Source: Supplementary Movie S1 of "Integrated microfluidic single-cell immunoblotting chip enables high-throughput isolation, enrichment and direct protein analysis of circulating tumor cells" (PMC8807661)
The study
The authors build a chip with a zigzag channel, a filter chamber and a gel with microwells, meant to sort tumour cells from blood without labels and then measure proteins in single cells.

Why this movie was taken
It is a test of the sorting channel with beads instead of cells. Polystyrene particles of 10 µm (standing in for white blood cells) and 24 µm (standing in for MCF-7 tumour cells) are pumped at 1.4 mL/min and filmed near the outlets with a high-speed camera on an upright microscope. Single greyscale view, no fluorescent marker. The channel splits into an inner outlet (550 µm wide) and an outer outlet (950 µm); from these widths the narrower left branch should be the inner one. Channel height 80 µm. Frame interval and scale bar are not given. Many specks stay in the same place in the first and last frames. Identification rests on file order and caption; a companion movie shows cells in a similar view.

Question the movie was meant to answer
Where across the channel do particles of each size travel as they near the split, and which outlet do they enter?

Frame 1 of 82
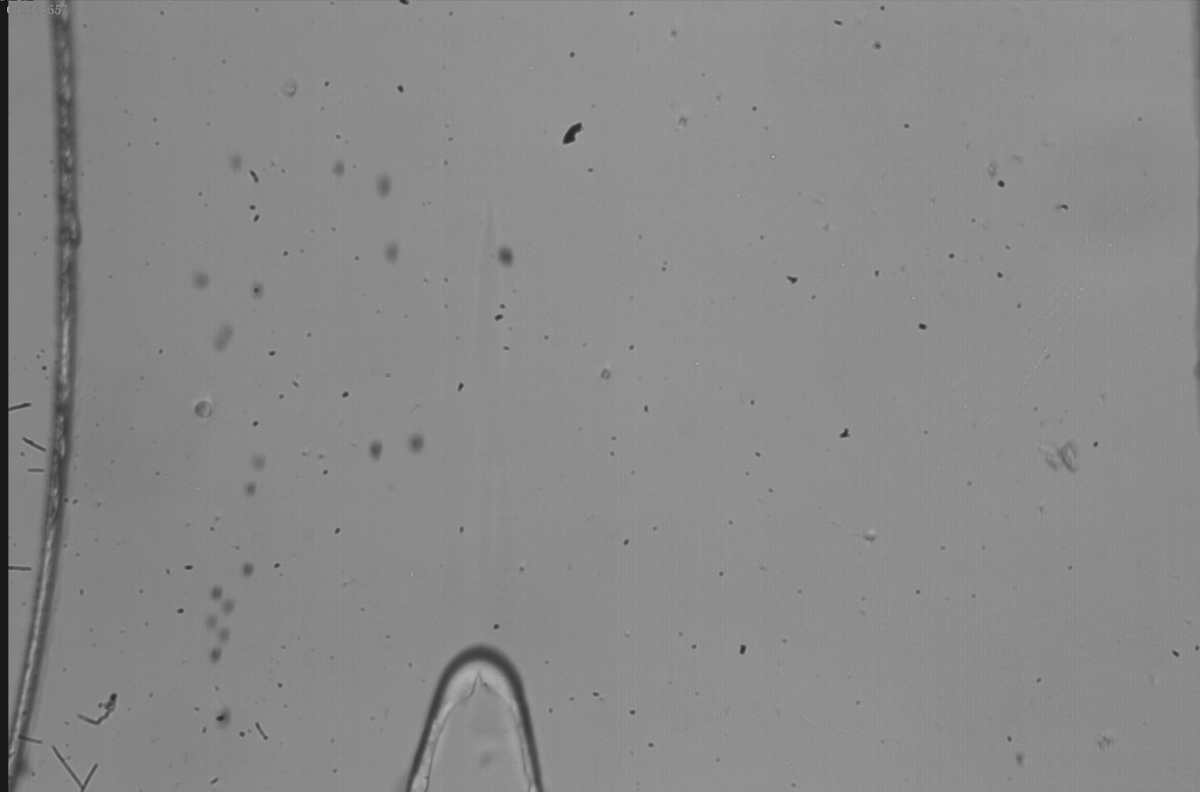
No living cells are present here: rigid polystyrene beads stand in for blood, 10 µm for white cells and 24 µm for MCF-7 tumour cells, so the test isolates size from cell deformability. In curved or zigzag channels generally, fluid inertia pushes particles toward preferred positions while secondary flow at the bends stirs them sideways. Because inertial lift rises steeply with particle size, large and small particles can settle at different distances from the wall, and a divider then separates them. The movie asks whether that has happened by the split, where flow should average about 0.2 m/s if the channel is roughly 1.5 mm wide.

The sorter already carries particles. About twenty soft, round bodies lie on the inner side, most in a loose band off the inner wall, others closer to the divider's line and one almost level with its tip. If the branch widths set the scale, the blurred lane bodies span about 15 µm, and blur only adds width, so they are probably the 10 µm white-cell stand-ins. The bodies nearer the divider look a little wider and darker, which focus alone could explain. The lowest are already abreast of the inner branch's mouth. Many sharper specks across the channel are stationary debris. No clearly larger body is in view, so one frame cannot yet show where the 24 µm beads travel.

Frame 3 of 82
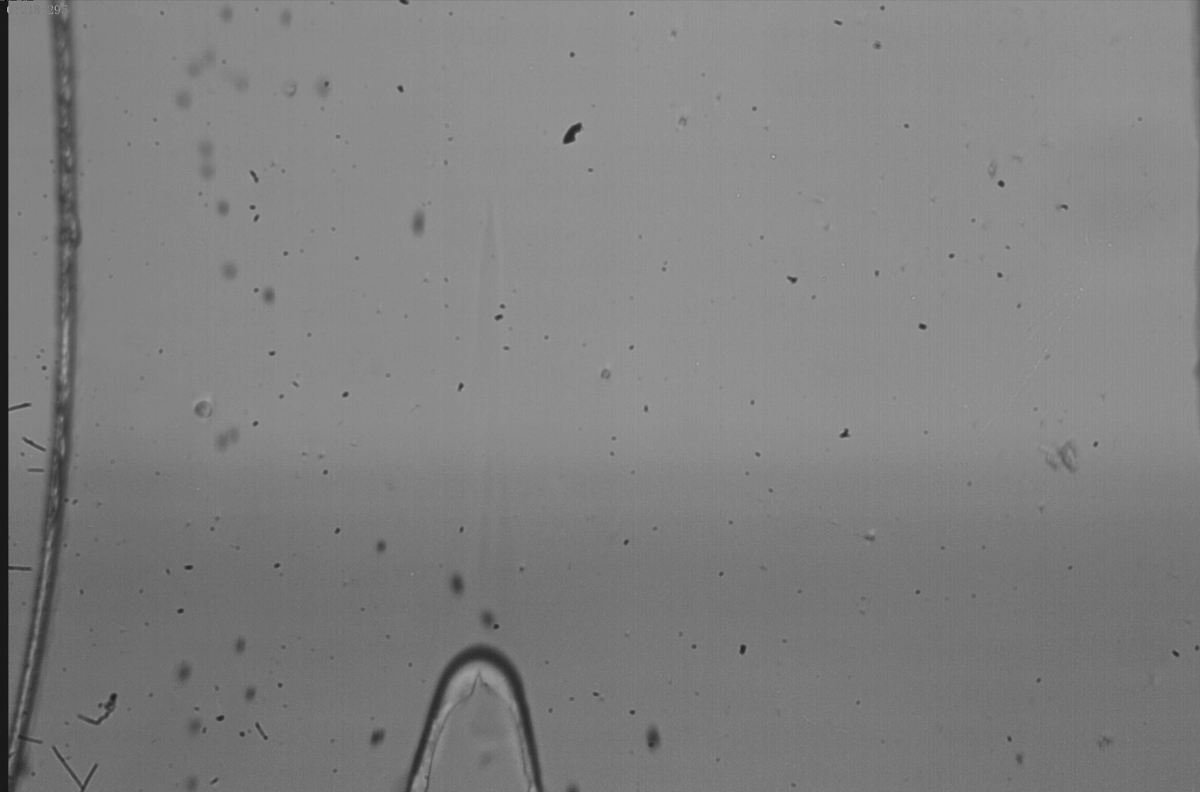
The flow is now sorting beads by streamline: those in the band near the inner wall enter the inner branch, while a few strays closer to the middle are drawn outward. The bead that began almost level with the divider tip has passed into the outer branch, and one that began a little to its inner side appears to have slipped around the tip the same way. A neighbour that started slightly nearer the inner wall went inward. The last streamline feeding the inner outlet therefore lies inward of the tip upstream, probably because the wider outer branch draws most of the flow. This qualifies my earlier "inner side" description, since starting there does not guarantee the inner outlet.

A fresh group of beads has arrived in the same inner band, supporting a maintained lateral position rather than a chance cluster. The strays are only slightly wider than the band's beads, so they are probably 10 µm beads that were not fully focused; those taken outward would be white-cell stand-ins reaching the tumour-cell outlet. Two ring-like bodies never moved, so they are debris or stuck particles. No clearly larger bead has appeared yet.

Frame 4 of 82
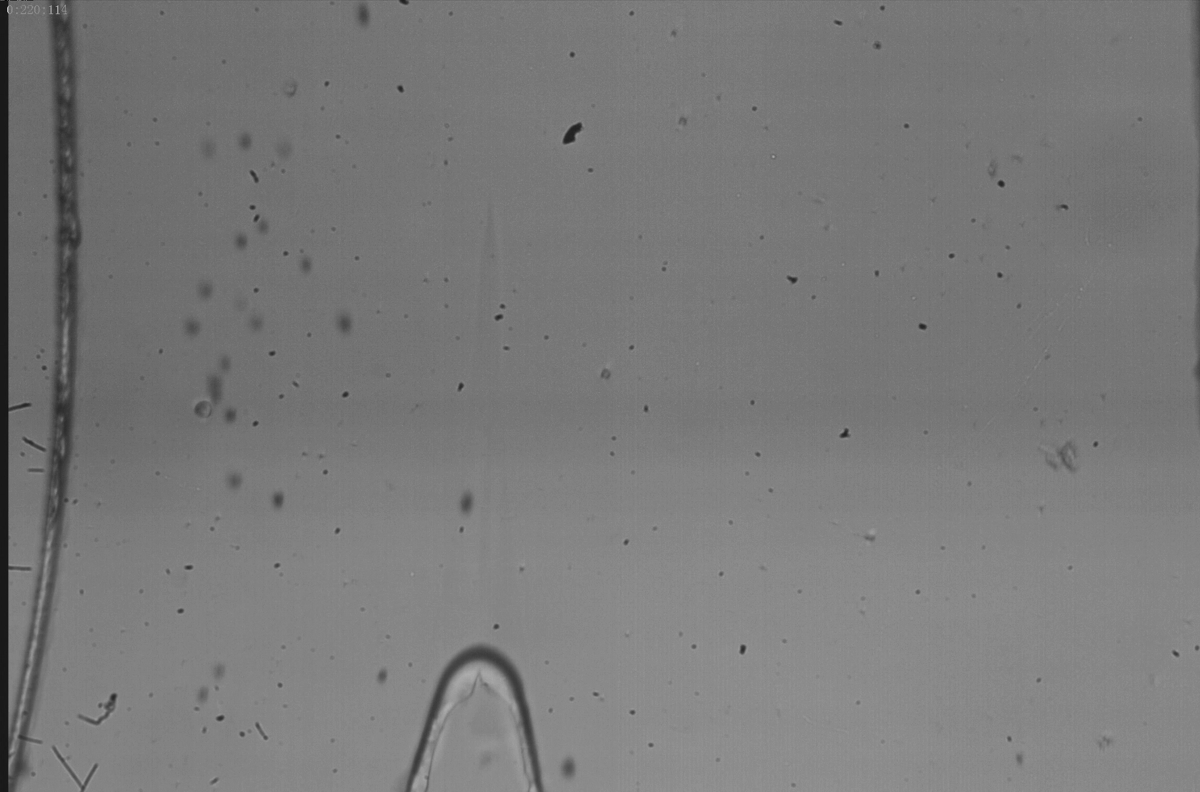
The split keeps sending the main band inward while drawing strays outward, and this interval shows the streamlines fanning apart before the tip. Most upstream beads in the inner band moved downstream almost in file, with slight outward drift. Farther down, a close pair veered toward the inner wall as it entered the inner branch. A bead nearer mid-channel drifted outward several times more and is now almost level with the tip, probably bound for the outer branch. This fits the outer branch drawing more of the flow. One small stray stopped drifting outward and passed inward beside the divider, while a stray from just above the tip has most likely passed into the outer branch.

That mid-channel bead also travelled farthest, and speeds differ even within the band. Beads probably ride at different heights in the 80 µm depth, where flow is slower near floor and roof, so lateral focusing need not mean focusing in depth. Few new beads follow, so supply is uneven. None is clearly larger than the rest, so the 24 µm beads have yet to show their route.

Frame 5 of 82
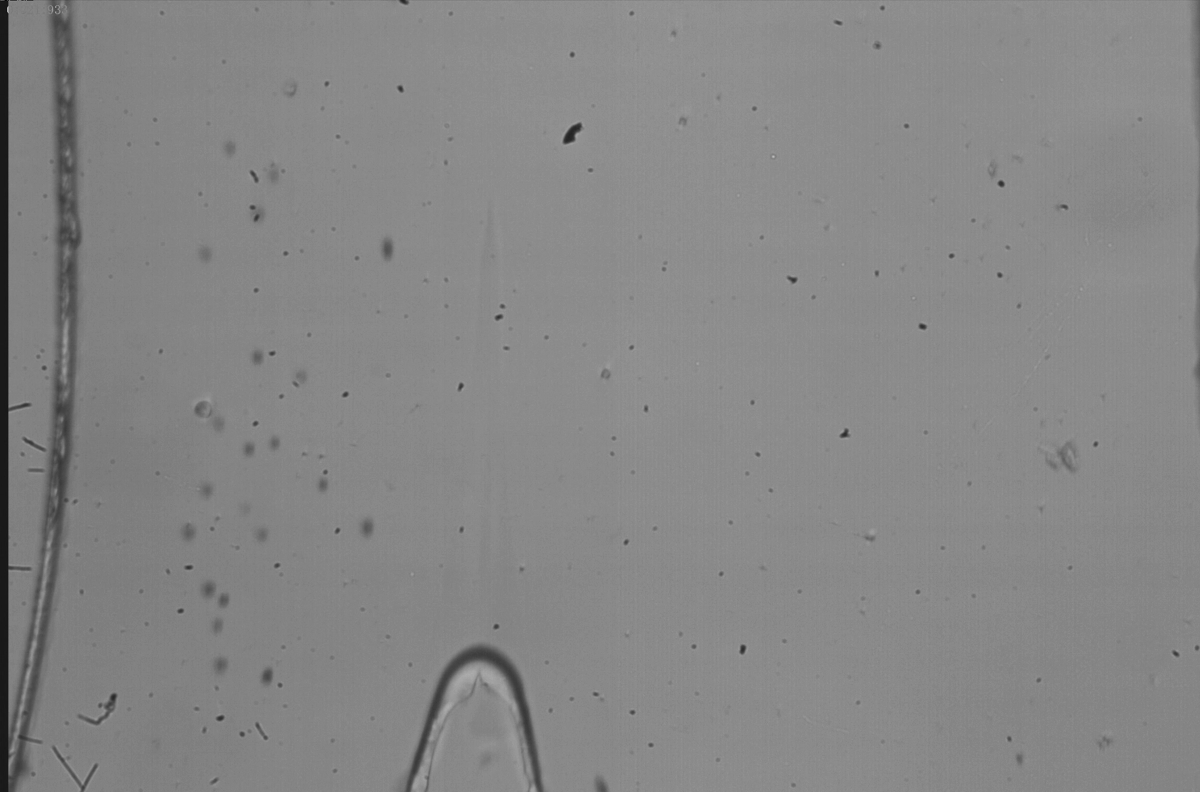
The flow is spreading the beads in an orderly fan, most simply explained by beads following diverging streamlines rather than still migrating toward new positions. Beads close to the inner wall moved almost straight downstream, while outward drift increased steadily toward mid-channel, so neighbours kept their order. Nearer the split, two beads turned back toward the inner wall and advanced a little less than those upstream. That slowing is expected where the stream widens and the outer branch draws much of it.

The mid-channel stray I expected to go outward has left its place above the tip. A bead now leaving the view along the divider's outer face is most likely the same one. The inner band stays on course for the inner branch, with three new arrivals. One faint bead in the band appears to have advanced about a quarter farther than its neighbours, perhaps riding nearer mid-height where flow is fastest, although its match is uncertain. No clearly larger bead is present.

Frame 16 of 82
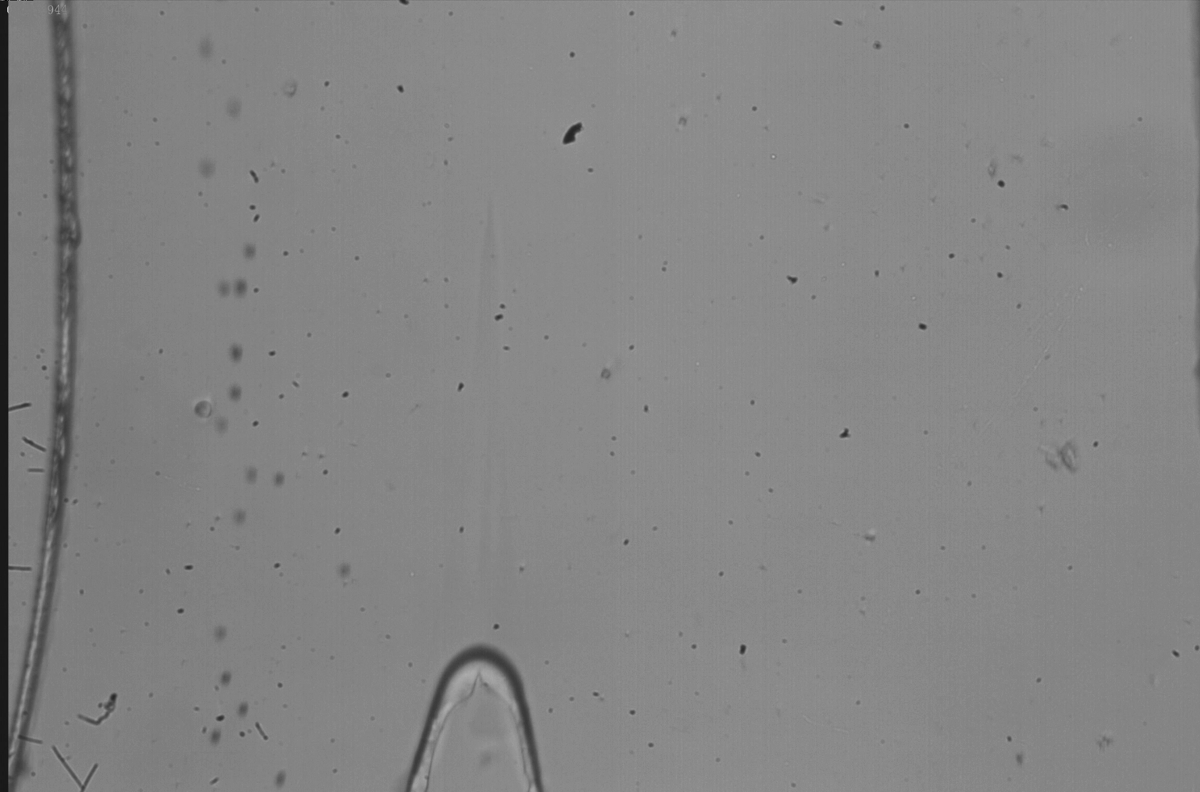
The sorter still holds its small beads at a preferred distance from the inner wall while new ones replace them. Successive groups have entered the inner branch, yet the current beads occupy the same lane, now in a looser, narrower file with only one clear stray. This persistence is what inertial focusing set upstream would produce, though fewer beads may also make the band look tighter.

The strays now bracket the dividing streamline. One passing well inward of the tip stayed on the divider's inner side; another that came almost onto the tip was leaning outward, and a third, nearer mid-channel, veered past on the outer side. Stray beads therefore need not be lost: the current one follows a path inward of the first and will probably enter the inner branch. Several strays smear along their path, consistent with faster flow away from the wall. The outer half still carries no bead clearly larger than the lane beads, so separation by size remains untested here.

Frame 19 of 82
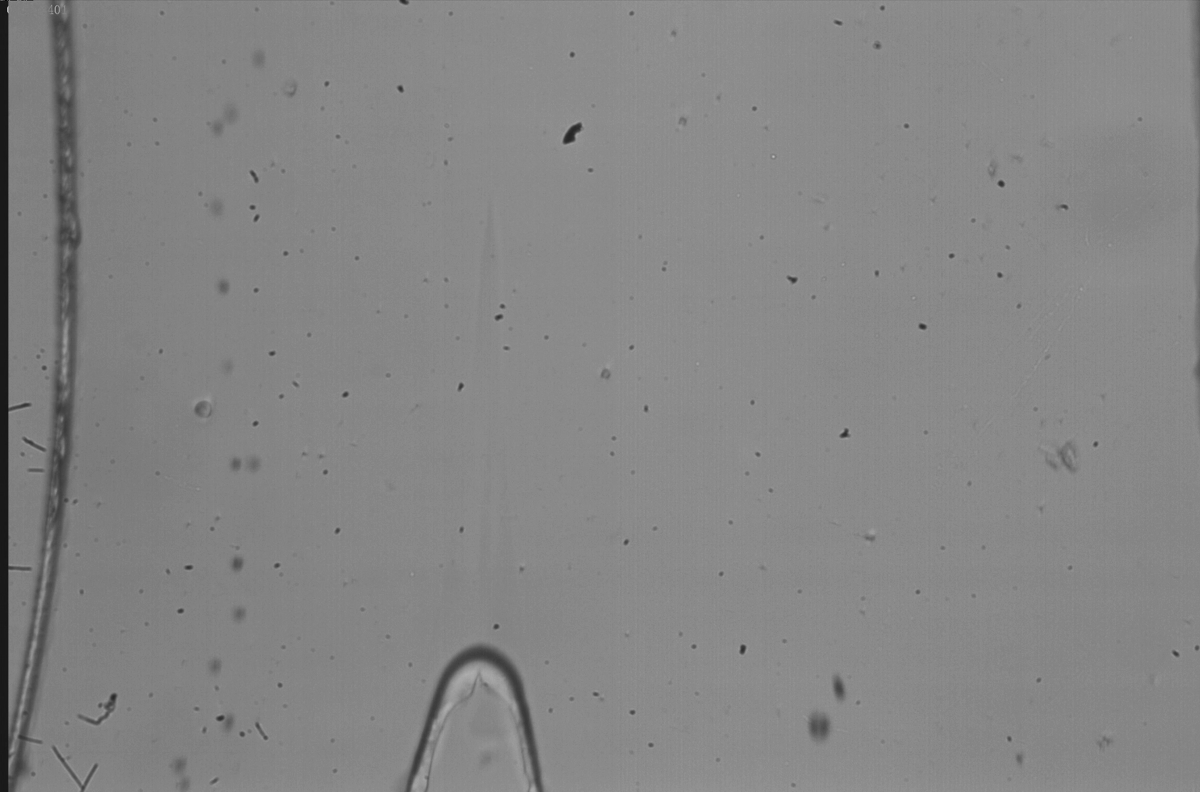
The sorter now shows a second route: two close bodies cross the outer half and reach the outer branch's mouth. They keep almost the same spacing, drift steadily outward and cover roughly 1.5 times the distance per frame of inner beads near the split. Riding the faster core while that branch draws most of the flow would explain this.

The larger body is nearly twice as wide as the inner-lane beads and is the first clear 24 µm candidate. It enters near mid-width, far from the small beads' lane, as size-dependent focusing would place it. It keeps the same width and faintly two-lobed look through three successive frames, so it is more likely one bead than two overlapping by chance, although a bonded doublet is not excluded. Its partner is only as wide as the lane beads, probably a 10 µm bead travelling outside its lane. Thus the outer route is not reserved for large beads, and one passing pair cannot establish a size rule.

Meanwhile the inner lane was replenished and kept entering the inner branch. The stray I expected to go inward apparently did, turning toward the inner wall at the branch mouth.

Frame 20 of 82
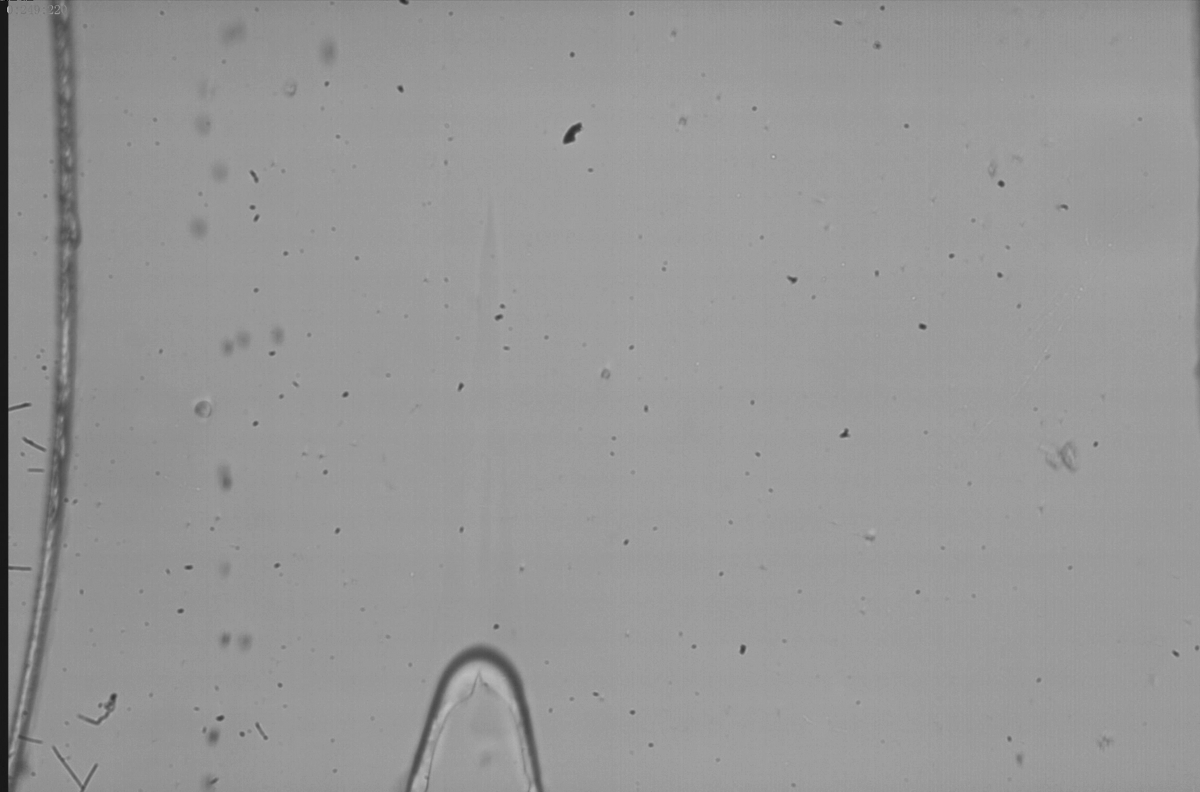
The inner stream carries its beads on at different speeds, so they shear past one another while keeping their lanes. A faint bead that trailed a sharper one now appears to overlap it almost completely, having covered roughly a third more distance. Differing focus suggests they ride at different depths, the faster probably nearer mid-height, so they need not have touched. By contrast, the side-by-side pair farther down advanced together to the inner branch's mouth, with spacing almost unchanged.

Overlaps of this kind last only while one bead passes another. That is unlike the broad two-lobed body on the outer route, which kept its form over several frames. That body and its companion have left, and no replacement is recognisable in the outer half, so the outer route looks intermittent.

The inner lane was replenished, some beads arriving slightly nearer the wall. A bead at the lane's mid-channel edge moved farthest among those I could match, supporting faster flow away from the wall. One large body so far is too few to show separation by size.

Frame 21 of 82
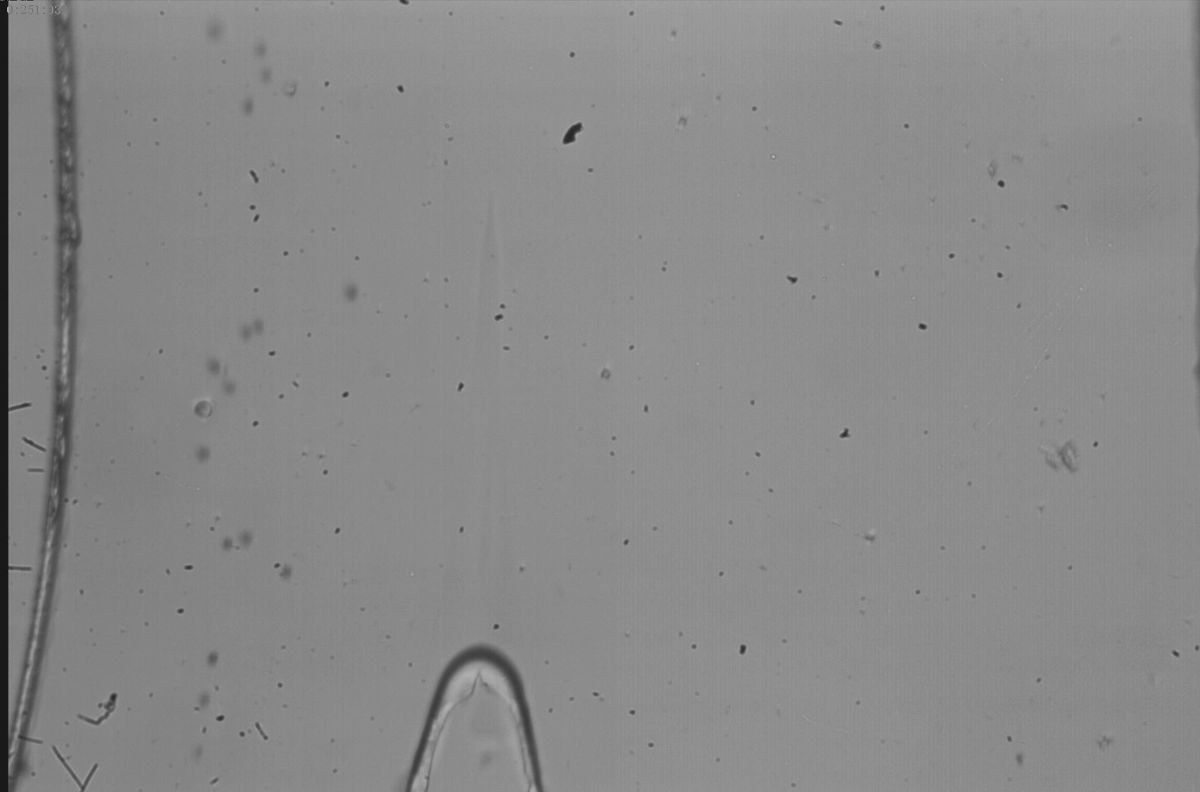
The inner stream has carried one bead past another, as beads riding on separate layers of flow would. The sharp and faint beads that overlapped earlier have most likely separated, the fainter one now leading after covering about a quarter more distance. Their separation argues against contact and strengthens the depth explanation, although another faint bead nearby makes the match less than certain.

Speed also varies across the lane. Of three beads that were nearly abreast, the two nearer the wall advanced together with their spacing intact, while the third, farther toward mid-channel, moved about a fifth farther. Yet a close upstream pair seems to have outrun a stray even farther from the wall, so depth can outweigh lateral position.

The side-by-side pair has left through the inner branch and four beads have arrived upstream. No moving bead is recognisable in the outer half, so this step adds nothing on separation by size.

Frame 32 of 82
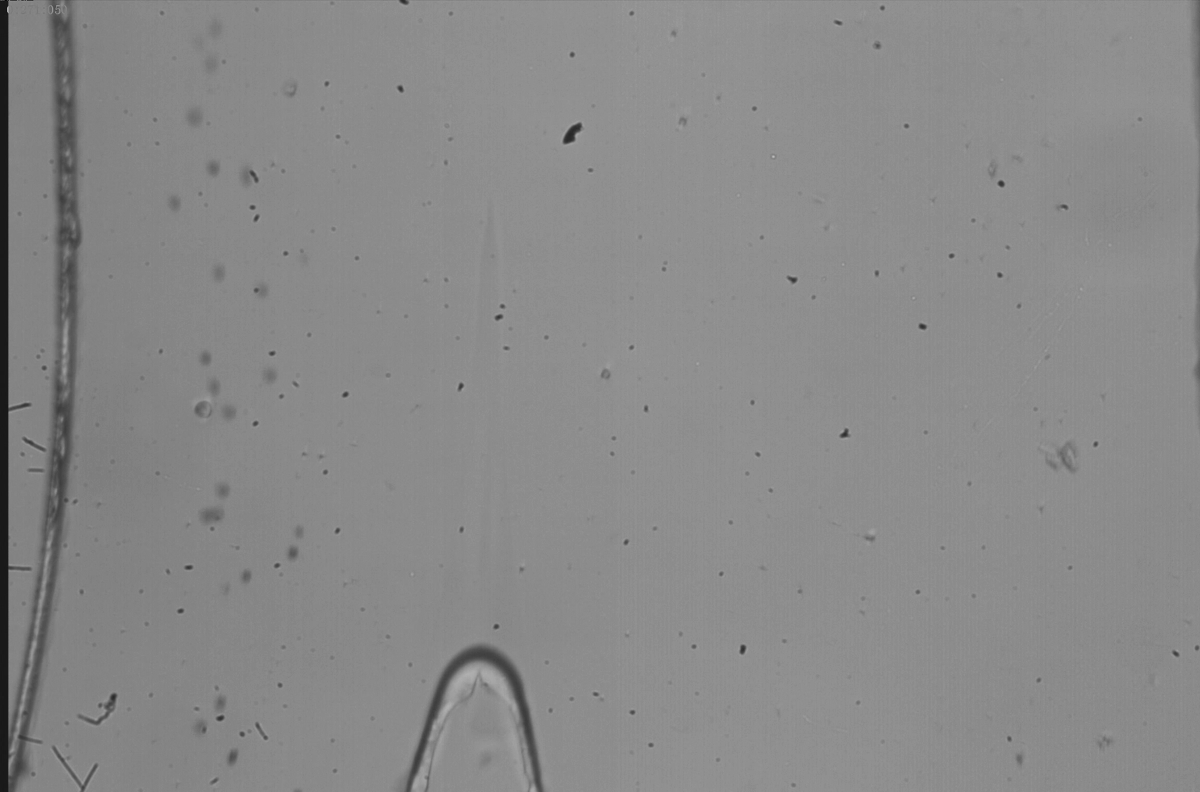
The inner stream keeps its lane while the supply of beads rises and falls, and strays continue to test where the flow divides. The stray seen well inward of the tip in the previous frame went into the inner branch, passing inward of the divider. A later one, somewhat nearer mid-channel, was swept around to the outer branch. Their fates again put the dividing streamline inward of the tip.

Another stray then came through smeared along its path, leaning outward, and met the tip almost head-on, losing about a quarter of its pace. It was gone from the tip one frame later, so its outlet was not seen. It was dark but no broader than the lane beads, so it was probably another 10 µm bead. The file thinned briefly, then refilled to about twenty beads. All now lie well inside the inner branch's catchment, several arriving closer to the wall than before. This looks like uneven supply and scatter rather than a new focusing position.

No large body crossed the outer half in this interval, so separation by size gains no new evidence.

